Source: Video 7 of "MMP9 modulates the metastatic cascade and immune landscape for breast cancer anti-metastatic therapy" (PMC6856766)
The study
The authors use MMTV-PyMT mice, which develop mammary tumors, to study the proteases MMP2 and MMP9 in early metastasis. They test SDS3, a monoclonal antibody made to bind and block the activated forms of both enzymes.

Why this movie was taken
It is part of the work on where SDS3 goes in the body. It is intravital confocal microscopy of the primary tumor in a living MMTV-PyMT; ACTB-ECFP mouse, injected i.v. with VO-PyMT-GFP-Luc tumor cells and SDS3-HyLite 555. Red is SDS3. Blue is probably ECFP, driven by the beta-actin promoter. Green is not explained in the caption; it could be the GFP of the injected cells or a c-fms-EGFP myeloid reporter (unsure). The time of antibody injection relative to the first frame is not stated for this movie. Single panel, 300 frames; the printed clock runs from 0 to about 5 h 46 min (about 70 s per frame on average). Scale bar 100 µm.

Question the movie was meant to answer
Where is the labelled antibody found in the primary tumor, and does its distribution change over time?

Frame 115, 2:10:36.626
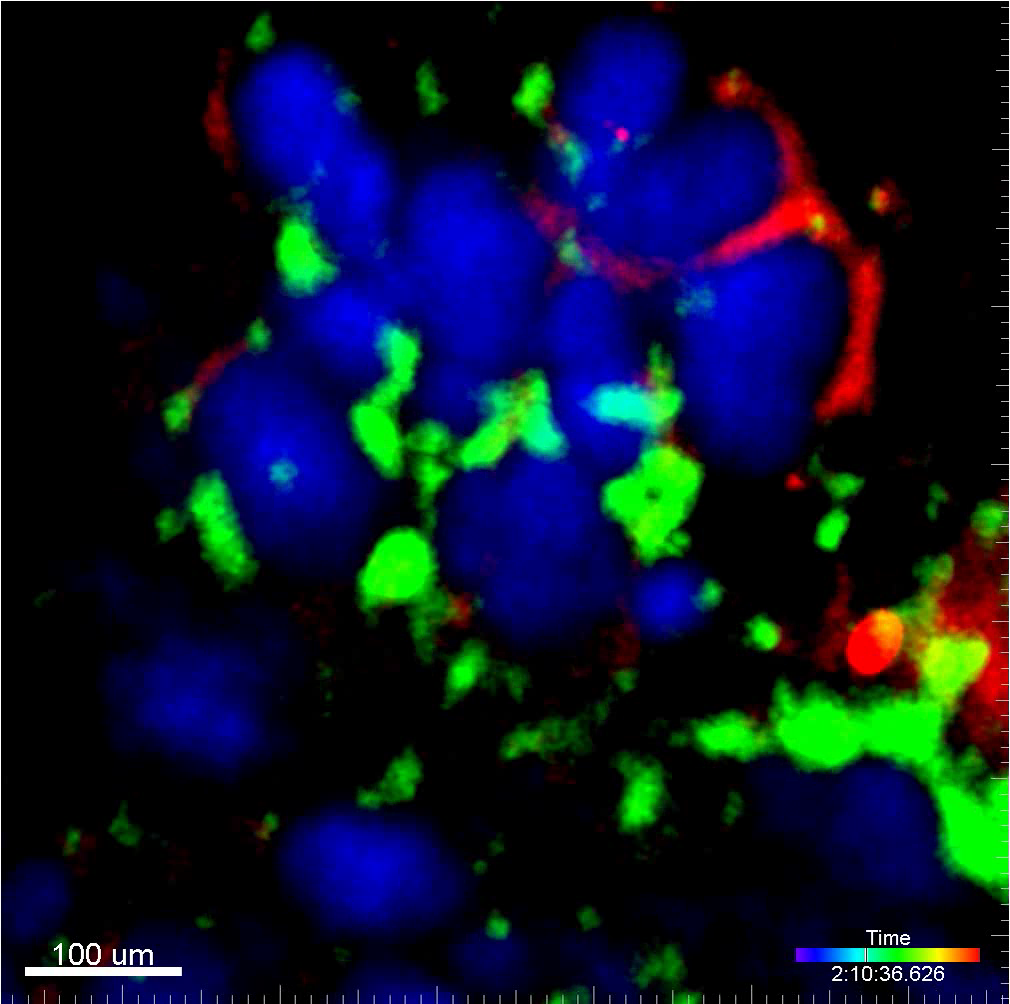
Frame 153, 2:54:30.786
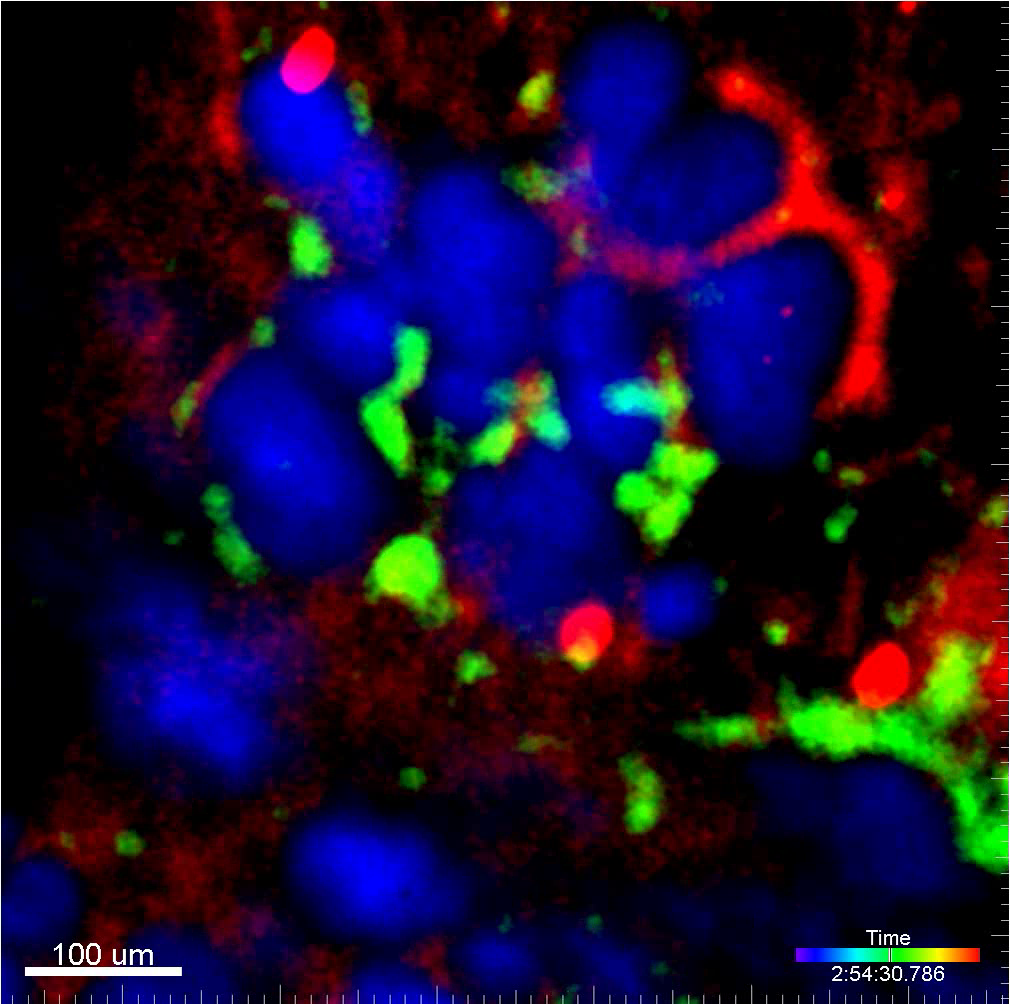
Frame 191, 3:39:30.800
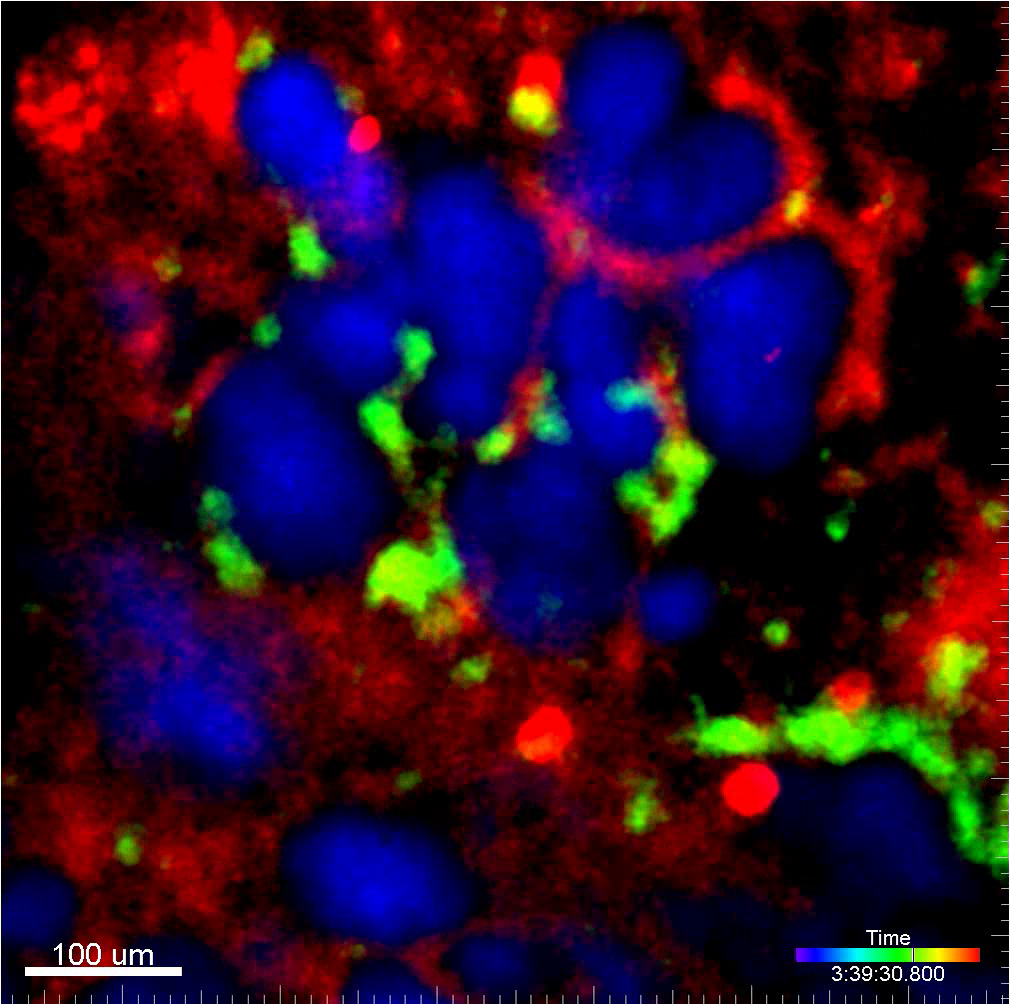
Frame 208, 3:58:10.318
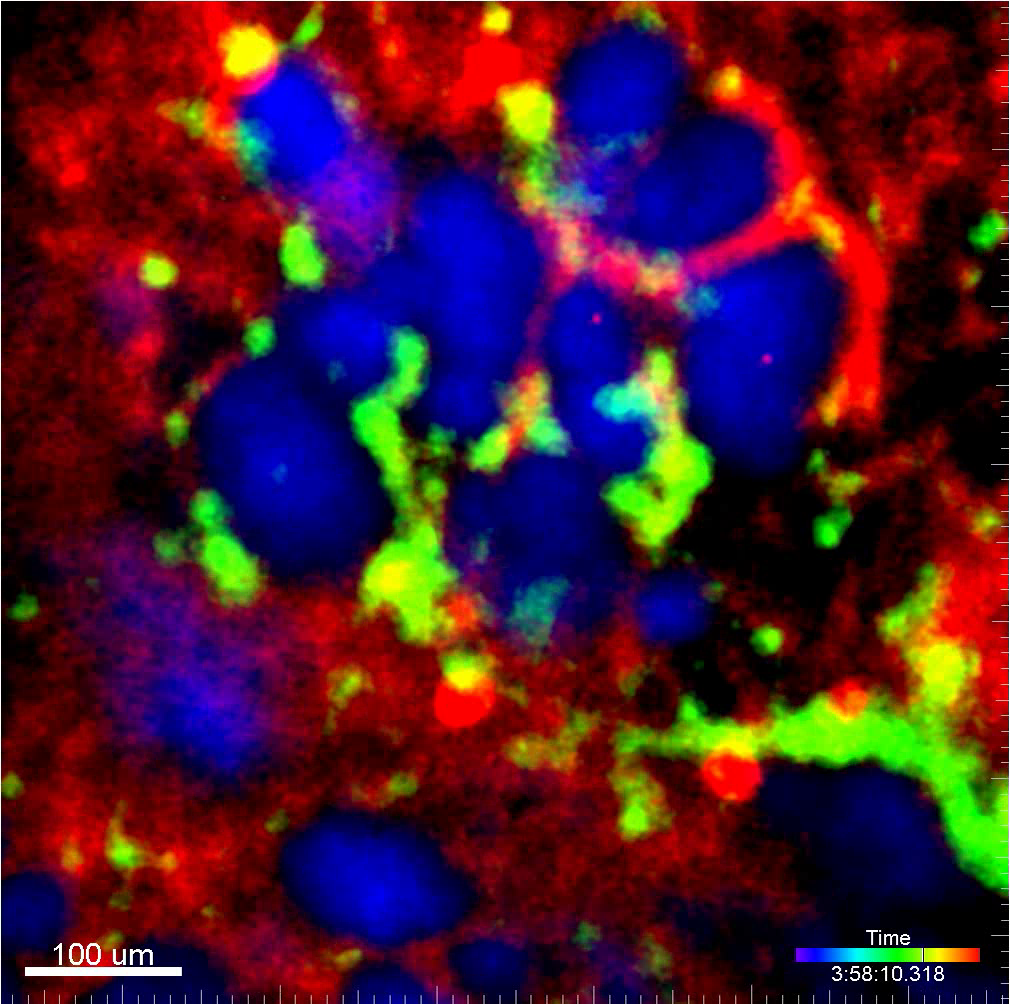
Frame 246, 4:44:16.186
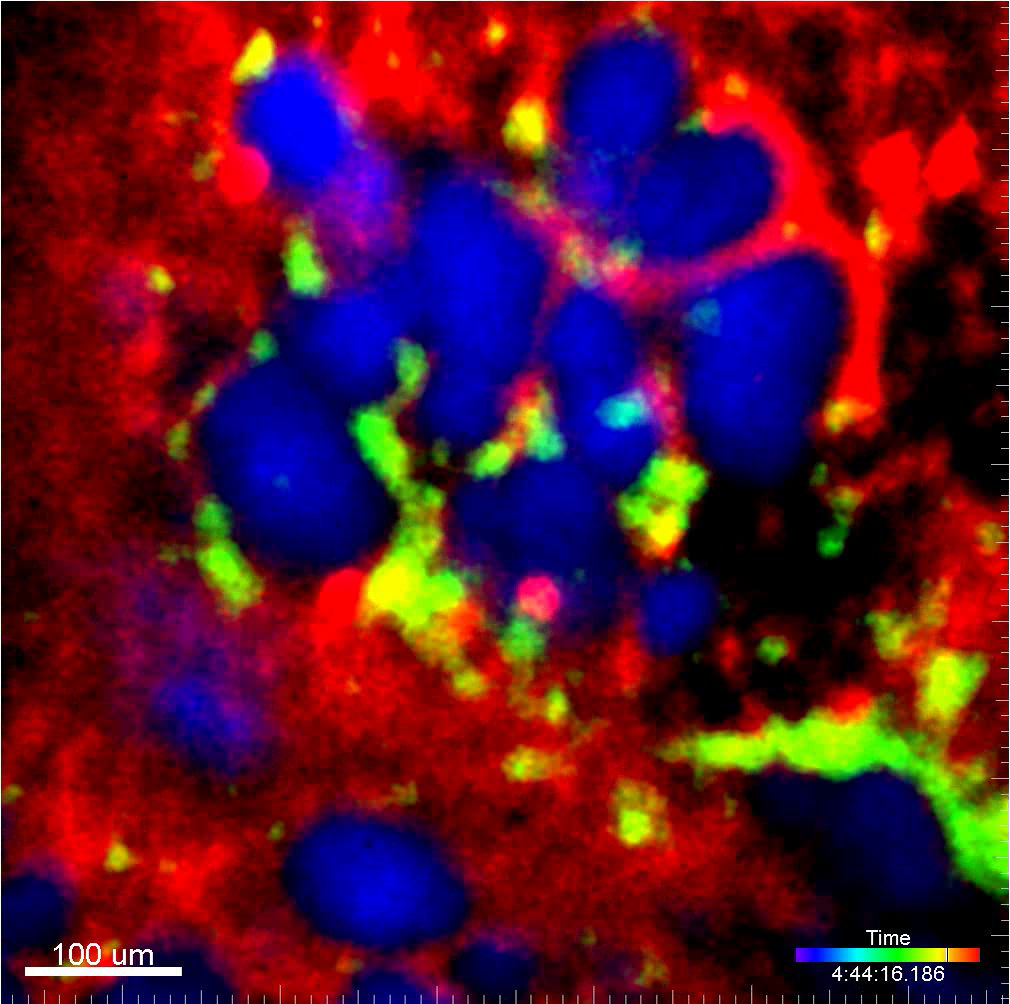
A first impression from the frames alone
SDS3-positive bodies migrate, pause, reverse and persist for hours in the tumor. Seen: compact, intense SDS3 bodies move along different paths while lobules and GFP groups stay put. They turn back (frames 171-197), cross structures and settle at lobule margins. Established: crawling leukocytes move at several µm/min, and neutrophils and macrophages carry MMP9 and Fc receptors. Inference: mobile cells captured circulating or stromal antibody and redistribute it, a route separate from passive leakage. The bodies become prominent about 1-2 h after SDS3 first appears, as gradual loading would predict. The background does not mention such carriers. Fc uptake, MMP binding and antibody aggregates inside phagocytes remain open.

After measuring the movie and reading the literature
Large antibody-bright bodies wander through a mouse tumor
After a labelled anti-MMP antibody enters one living mouse breast tumor, a few very bright, large round bodies move through the tissue, but the movie cannot show whether they are antibody-carrying immune cells or drifting labelled particles.

The labelled anti-MMP2/9 antibody SDS3 first appears in this tumor at frame 13 and then spreads through the stroma. About 80-110 minutes later, large, round, intensely red bodies appear. The first reader's description of their movement holds. Of 14 tracks, seven clearly move, three hover or creep, and four are static. Over six minutes all seven movers travel a median 15-34 µm, against 1.3-2.7 µm for the four static objects. One body turns back at frames 170-210, and one hovers at a lobule margin. The seven tracks may be only about five bodies. One is followed automatically for 70 minutes, or about 115 with one plausible join; a longer join fails the check. 'Hours' for a single body is therefore a judgment by eye.

What they are is undecided. No cell marker, unsaturated red, z-stack or isotype control in primary tumor is available. I looked for signs of shared drift: in four mover pairs, displacements over six minutes correlate at -0.27 to 0.64, mean 0.27, none significant against time-shifted data. Flow is thus neither shown nor excluded. The bodies measure 28-38 µm on average, large for a leukocyte, but the signal is clipped and may inflate them. The source figure identifies green as the myeloid reporter c-fms-EGFP. Away from green structures four of seven mover tracks show almost none; two are mixed and one is uninformative. This weakens, for those four, the reading as reporter-positive macrophages.

Gradual loading is not seen, but not refuted. My detector selected saturated objects, so their brightness at first detection proves nothing. Looking back in time, two of two bodies appearing inside the field go from dim or absent to clipped within one or two frames while their outline grows, as if entering the imaged depth. Transfer or redistribution of antibody was not measured.

I put motile cells of unknown type at about 50% and drifting labelled particles or droplets at about 35%. None of four other movies opened repeats the finding, but none is time-matched.

The source paper, the nearest one I opened, already cites this movie for SDS3-positive stromal cells and raises Fc-receptor uptake. Its Fig S3A stills contain the bodies without comment. What is left as new is the movement, and the missing reporter in four of seven tracks, in one field of one mouse. Raw stacks and labelled isotype IgG would decide.

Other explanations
(1) Labelled aggregates, droplets or debris moving in fluid beside or between tissue: about 35%. For: smooth round outline, large similar size, abrupt entry in 2 of 2, positive displacement correlation in 3 of 4 mover pairs (none significant), a similar red sphere in V6. Against: static red objects beside movers; one body hovers at a margin for 47 frames while others move; one of 4 pairs is anticorrelated. (2) c-fms-positive macrophages loaded through Fc receptors, the source paper's reading of SDS3/dextran double-positive cells: about 5% for these bodies. For: paper text and Fig S3B. Against: 4 of 7 mover tracks show no green off green structures; 3 of 7 do not decide. (3) Neutrophils: about 5%, counted inside the cell estimate; motility and MMP9 fit, size does not, and V1's moving Gr1+ cells have no demonstrated SDS3. (4) Autofluorescent cells: about 5%; absence in frames 1-12 is uninformative, because large bodies only come about 80-110 min later. (5) Linking of unrelated flashes or depth changes: about 5% for main tracks, where consecutive frames show continuous motion, but likely for small flashing spots in frames 60-110. Percentages are rough judgments.

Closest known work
PMC6856766 (source, opened: passages and Figs 3, S3): the nearest paper I opened. Same: this movie, SDS3-positive stromal cells, Fc/opsonization caveat. Left as new: movement of large bodies, and lack of displayed c-fms-EGFP in 4 of 7 mover tracks. PMC7417741 (abstract seen only, not opened): labelled CTLA-4 Ig binding synovial macrophages and fibroblasts in vivo; a different tissue, and no moving carriers in the abstract portion shown. Recalled leads, not tests: Egeblad 2008 and Arlauckas 2017; the identifiers I tried were unavailable and searches did not return them.

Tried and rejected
Withdrawn: independence from the 17-pair mean (0.08), since mover-only pairs average 0.27. Withdrawn: 'all saturated at first detection', circular because the track filter required red above 238; replaced by the look-back. In that look-back tracks 2 (at the frame's top edge), 4, 6, 7, 9 and 11 do not count as fresh appearances: red was already nearby or the track continues another. Frame-to-frame correlations (17 of 17 pairs positive, 0.12-0.53) include static object 8, so residual registration jitter is present. First tissue-motion estimate of zero was dominated by fixed axis ticks and redone. First segmentation returned nothing, rewritten. Blue or green attenuation under bodies gave no consistent answer. Apparent split at frames 157-166: two overlapping objects or a deforming one.

